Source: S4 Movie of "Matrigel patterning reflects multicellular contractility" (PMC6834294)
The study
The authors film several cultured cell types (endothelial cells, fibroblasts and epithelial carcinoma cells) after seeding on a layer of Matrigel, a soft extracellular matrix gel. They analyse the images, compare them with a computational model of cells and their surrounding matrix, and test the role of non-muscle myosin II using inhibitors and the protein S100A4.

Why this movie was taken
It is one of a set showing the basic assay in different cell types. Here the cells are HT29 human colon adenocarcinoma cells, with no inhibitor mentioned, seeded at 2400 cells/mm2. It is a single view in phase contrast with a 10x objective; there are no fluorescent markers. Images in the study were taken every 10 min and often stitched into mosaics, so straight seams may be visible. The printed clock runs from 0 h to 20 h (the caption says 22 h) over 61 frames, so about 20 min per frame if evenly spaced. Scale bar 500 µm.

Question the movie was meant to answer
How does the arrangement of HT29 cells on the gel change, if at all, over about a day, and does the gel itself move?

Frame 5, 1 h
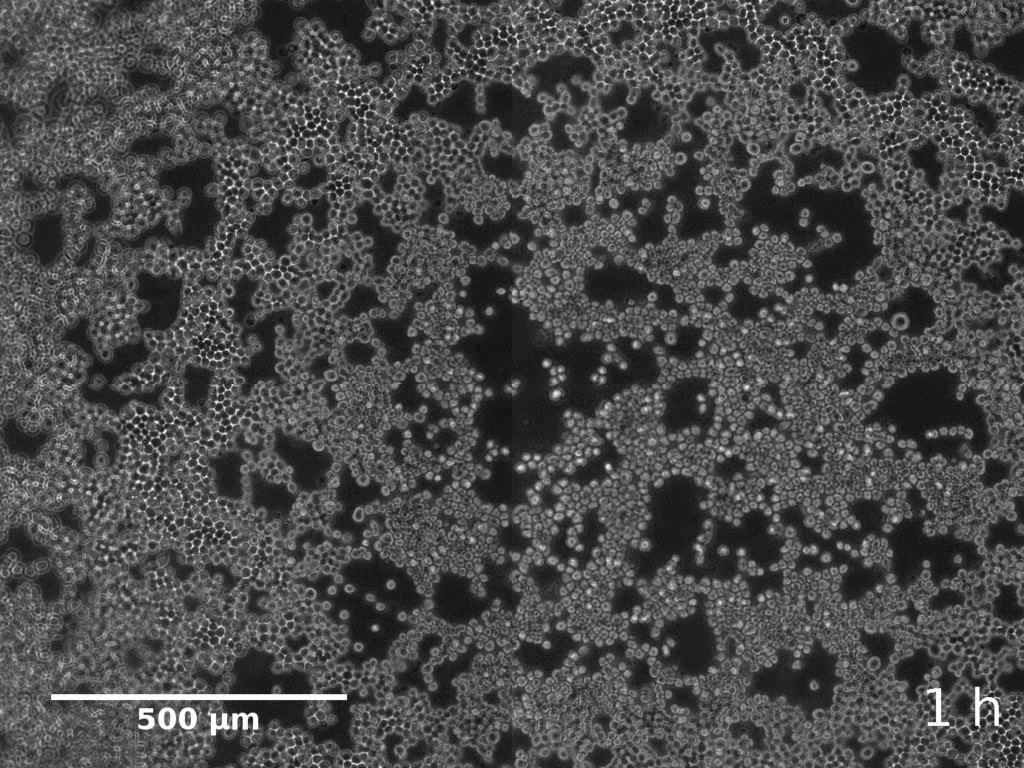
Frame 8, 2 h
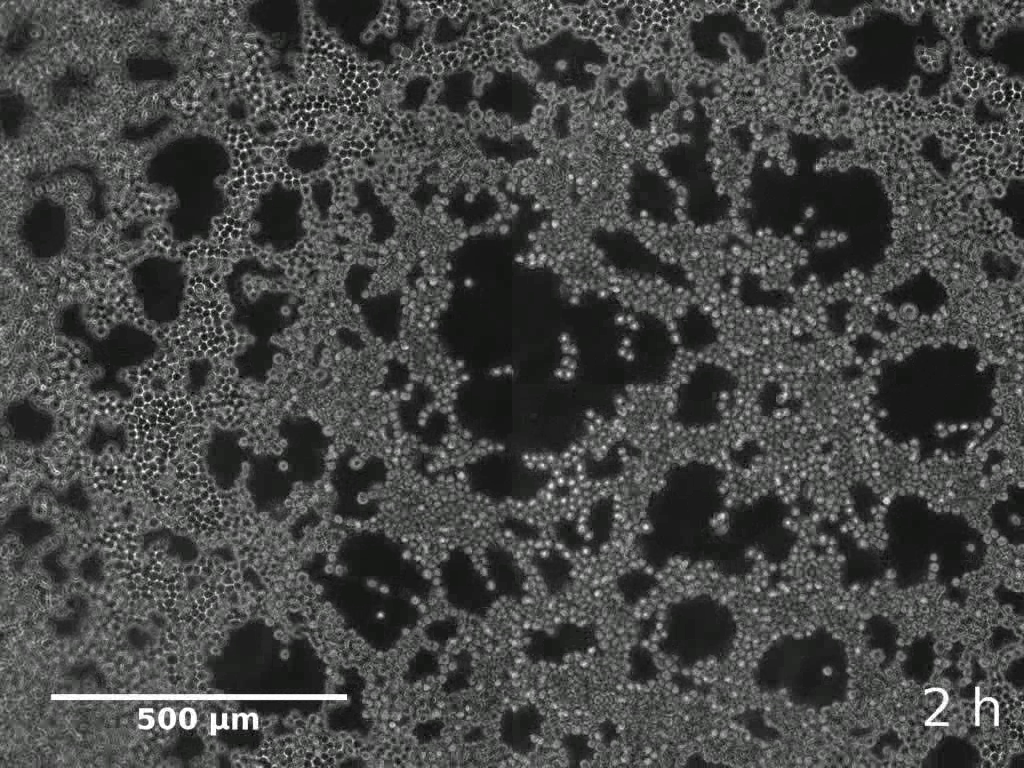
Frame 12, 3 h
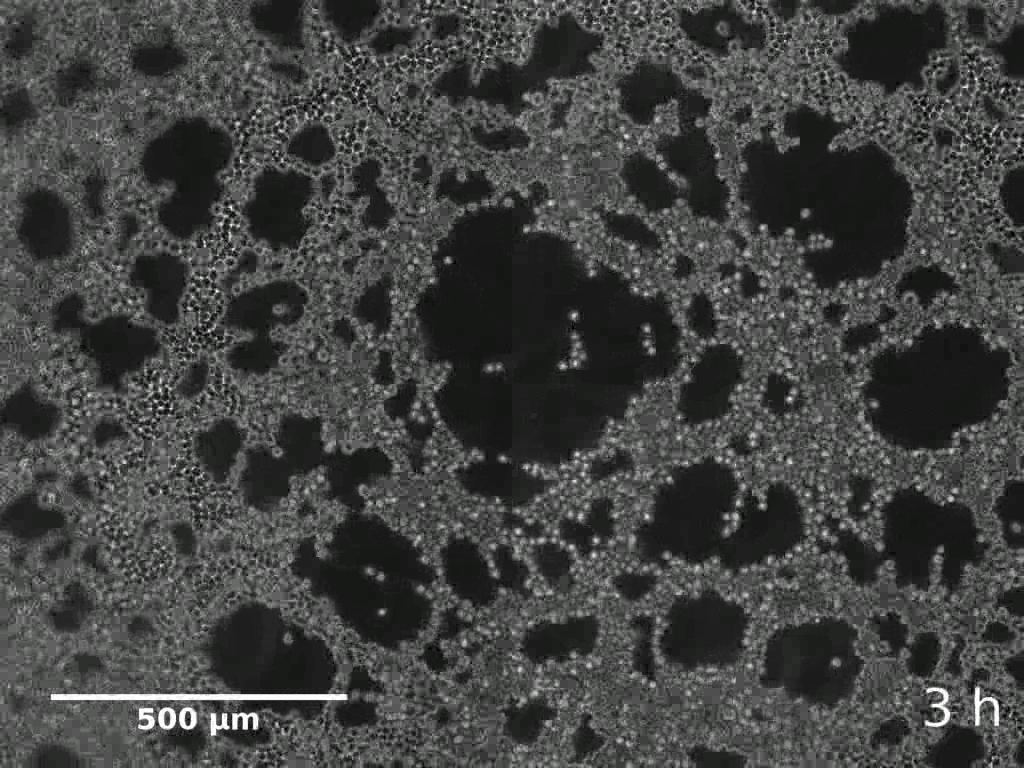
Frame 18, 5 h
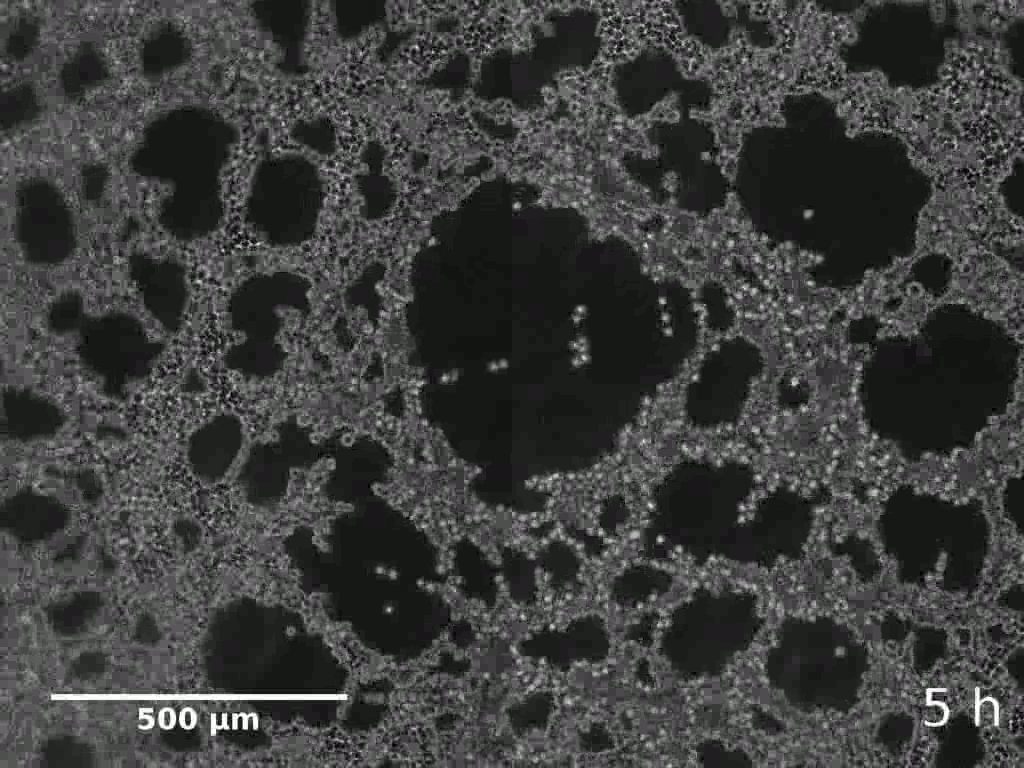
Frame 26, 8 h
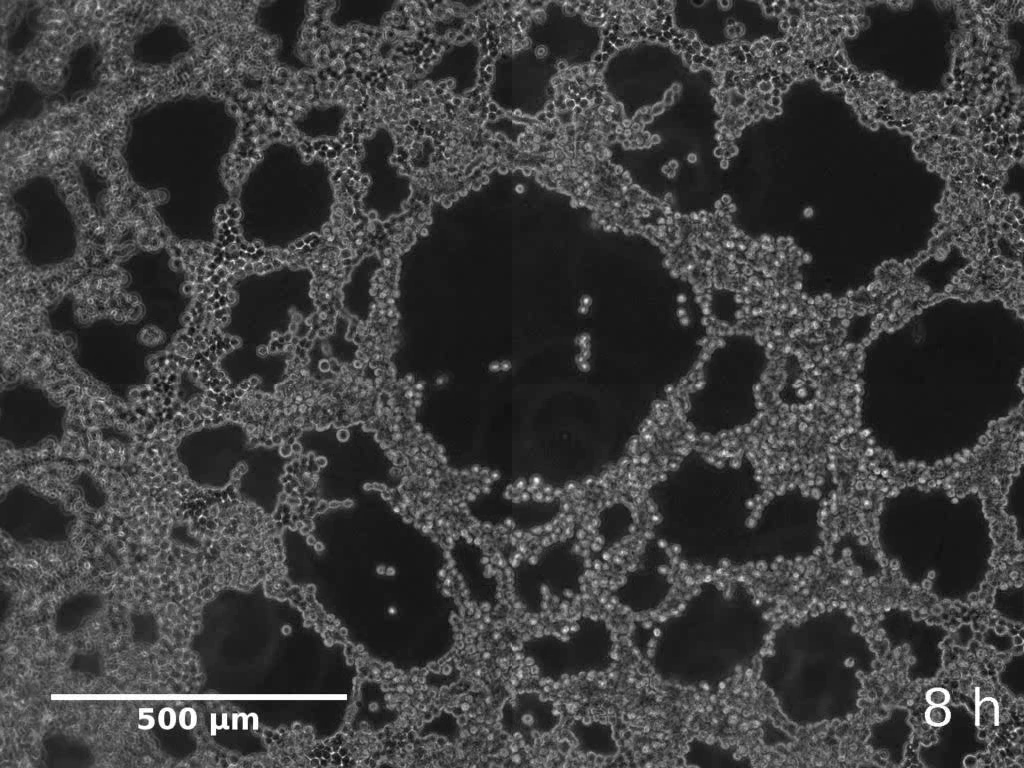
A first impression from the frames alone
Bare area between two stragglers roughly doubles within about 2 h, then keeps its length for 17 h without springing back. Seen: the pair-to-chain spacing grows from about 70 µm at 1 h to about 110 µm at 2 h and 140 µm at 3 h. It stays near 140-150 µm to 20 h, while the rim keeps withdrawing and a nearby wall breaks at about 14 h. The cells stay round and hardly crawl. Established: an elastic gel should partly recover when load is redistributed, whereas a viscoelastic or yielding gel keeps its deformation. Inference: if the stragglers report the gel, the cell-poor matrix was stretched early and the strain then became fixed (plastic flow, thinning, or matrix remodelling), so later opening growth is mostly cells sliding over or peeling from the gel. A switch from matrix-carried motion to slip within one opening would be a useful mechanical landmark. Steady load with no unloading of this patch could look the same.

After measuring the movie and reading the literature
One gap stops widening while neighbouring gaps grow
Inside one large opening in a sheet of colon cancer cells on soft gel, two groups of left-behind cells doubled their distance in about two hours and then barely separated further, but the three other distances measured in the same opening kept growing, so there is no sign that the bare area as a whole locked its shape.

What could not be tested comes first: there are no beads, no gel thickness and no unloading in this data, so plastic, elastic-under-load and cell-crawling explanations cannot be separated.

The measured distance is real. In the largest HT29 opening a pair and a short chain of left-behind cells can first be followed at frame 5. Their centres are 72 µm apart at 1.3 h, 111 µm at 2.3 h and 135 µm at 3.3 h. From about 5 h to 20 h they stay at 135-149 µm, with a slope of 0.6-0.7 µm/h. The pair lies on a mosaic seam, but relative tile steps are at most about 4 µm and do not follow the distance.

The inference that the bare gel was stretched early and then fixed is not supported. Of four distances measured in this opening, one levels off and three keep growing. A straggler to the left separates from the pair from 79 to 176 µm by 20 h. The triplet to the right separates from the chain from 83 to 178 µm by 10 h, slowing, and joins the rim. The chain lengthens vertically from 75 to 200 µm, partly through division and elongation. Lack of recoil proves little while the rim still pulls.

My preferred reading, at 40%, is uneven motion driven from the retreating rim, with later movement mainly in the outer part. Three of my own results speak against its simplest form. The chain keeps lengthening in the middle. The left straggler moves out about 30 px while the adjacent rim moves about 22 px, and the triplet catches up with the rim, which a passively dragged patch should not do; crawling, or gel drawn in under the rim, probably contributes. And in A431 a straggler crosses marks that do not move.

In that A431 opening (S3) six of six straggler distances grew from frame 10 to 45, one of them shrinking afterwards, so no early plateau repeats (0 of 1 movie tracked). Eight of eight background marks moved no more than 13 µm after frame 60. Whether these lie in thinned gel, beneath it or on the dish is unknown; if in the gel, they would help the first reader.

The source paper already describes elastoplastic creep with co-movement, shows this opening (Fig 1D), plots HT29 hole size rising then nearly levelling (Fig 1E) and tracks A431 features (Fig 1C). Bulk pure Matrigel is reported as mostly linear with little plastic loss. What remains new is the mismatch between distances within one opening, seen in one movie and a handful of cells.

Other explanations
1. Early stretch that becomes fixed, then slip or peeling (first reader): about 12%. For: no sustained recoil in the middle span; static marks in A431 while the rim retreats, if those marks lie in the gel. Against: 3 of 4 distances in the same opening keep growing. No recoil under continued pull is not evidence of plasticity. 
2. Independent crawling, division, elongation and cell-cell compaction set the distances: about 25%. For: the two outer stragglers outrun the nearby rim; the top chain cell moves about 39 µm in 1.3 h away from its neighbour; cells elongate late. Against: the motion is outward and coordinated early. 
3. The middle groups settle on or attach to a stiffer lower or thinned layer or the dish: about 20%. For: the A431 cluster is fixed within 2 px from frame 20 to 129. Against: the chain continues to lengthen vertically; no depth information. 
4. Stitching artefact: about 3% for the fast rise. Steps are at most about 4 µm against about 70 µm.

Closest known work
Nearest, opened: PMC6834294 itself: same movie, fast-then-slow HT29 hole growth, irreversible creep with co-movement. Left as new: only that in this one opening 1 of 4 distances levels off and 3 do not. 
Opened: PMC7612859: bulk rheology of pure Matrigel, predominantly linear over a wide strain range with about 5% loss of peak load on cycling; no cells pulling a thin layer. 
Abstract only: PMC5635002 (collagen irreversibly remodelled by traction), PMC6472805 (irreversible collagen and fibrin changes within minutes), PMC5037370 (cell lysis uncovers matrix viscoplasticity, the kind of unloading test needed here). They differ in matrix and geometry.

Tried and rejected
Sudden seam jumps as cause (too small). Frame 4 as start (not traceable). HT29 bare-gel texture tracking: only compression blocks and fixed optical rings seen. First A431 tracking run returned nothing; rerun on a crop. A431 track s2 discarded (match 0.2); ring positions before frame 45 not used because exact matches of 1.0 are codec copies; the cluster's exact matches may partly be copies too, but it keeps its place in sharp frames 45-129. Rim position beside the left straggler is noisy (gap 24-54 µm, jumping between frames 19, 23 and 27). My first draft called the left straggler's rim distance near-constant and the centre quiet; I withdraw both: from frame 31 the gap falls from 51 to 38 µm, and the chain keeps lengthening. Hole area after frame 37 is unreliable (merging). Searches 23-26, 32, 33, 37, 38 found no measurement of separation inside an opening on Matrigel.

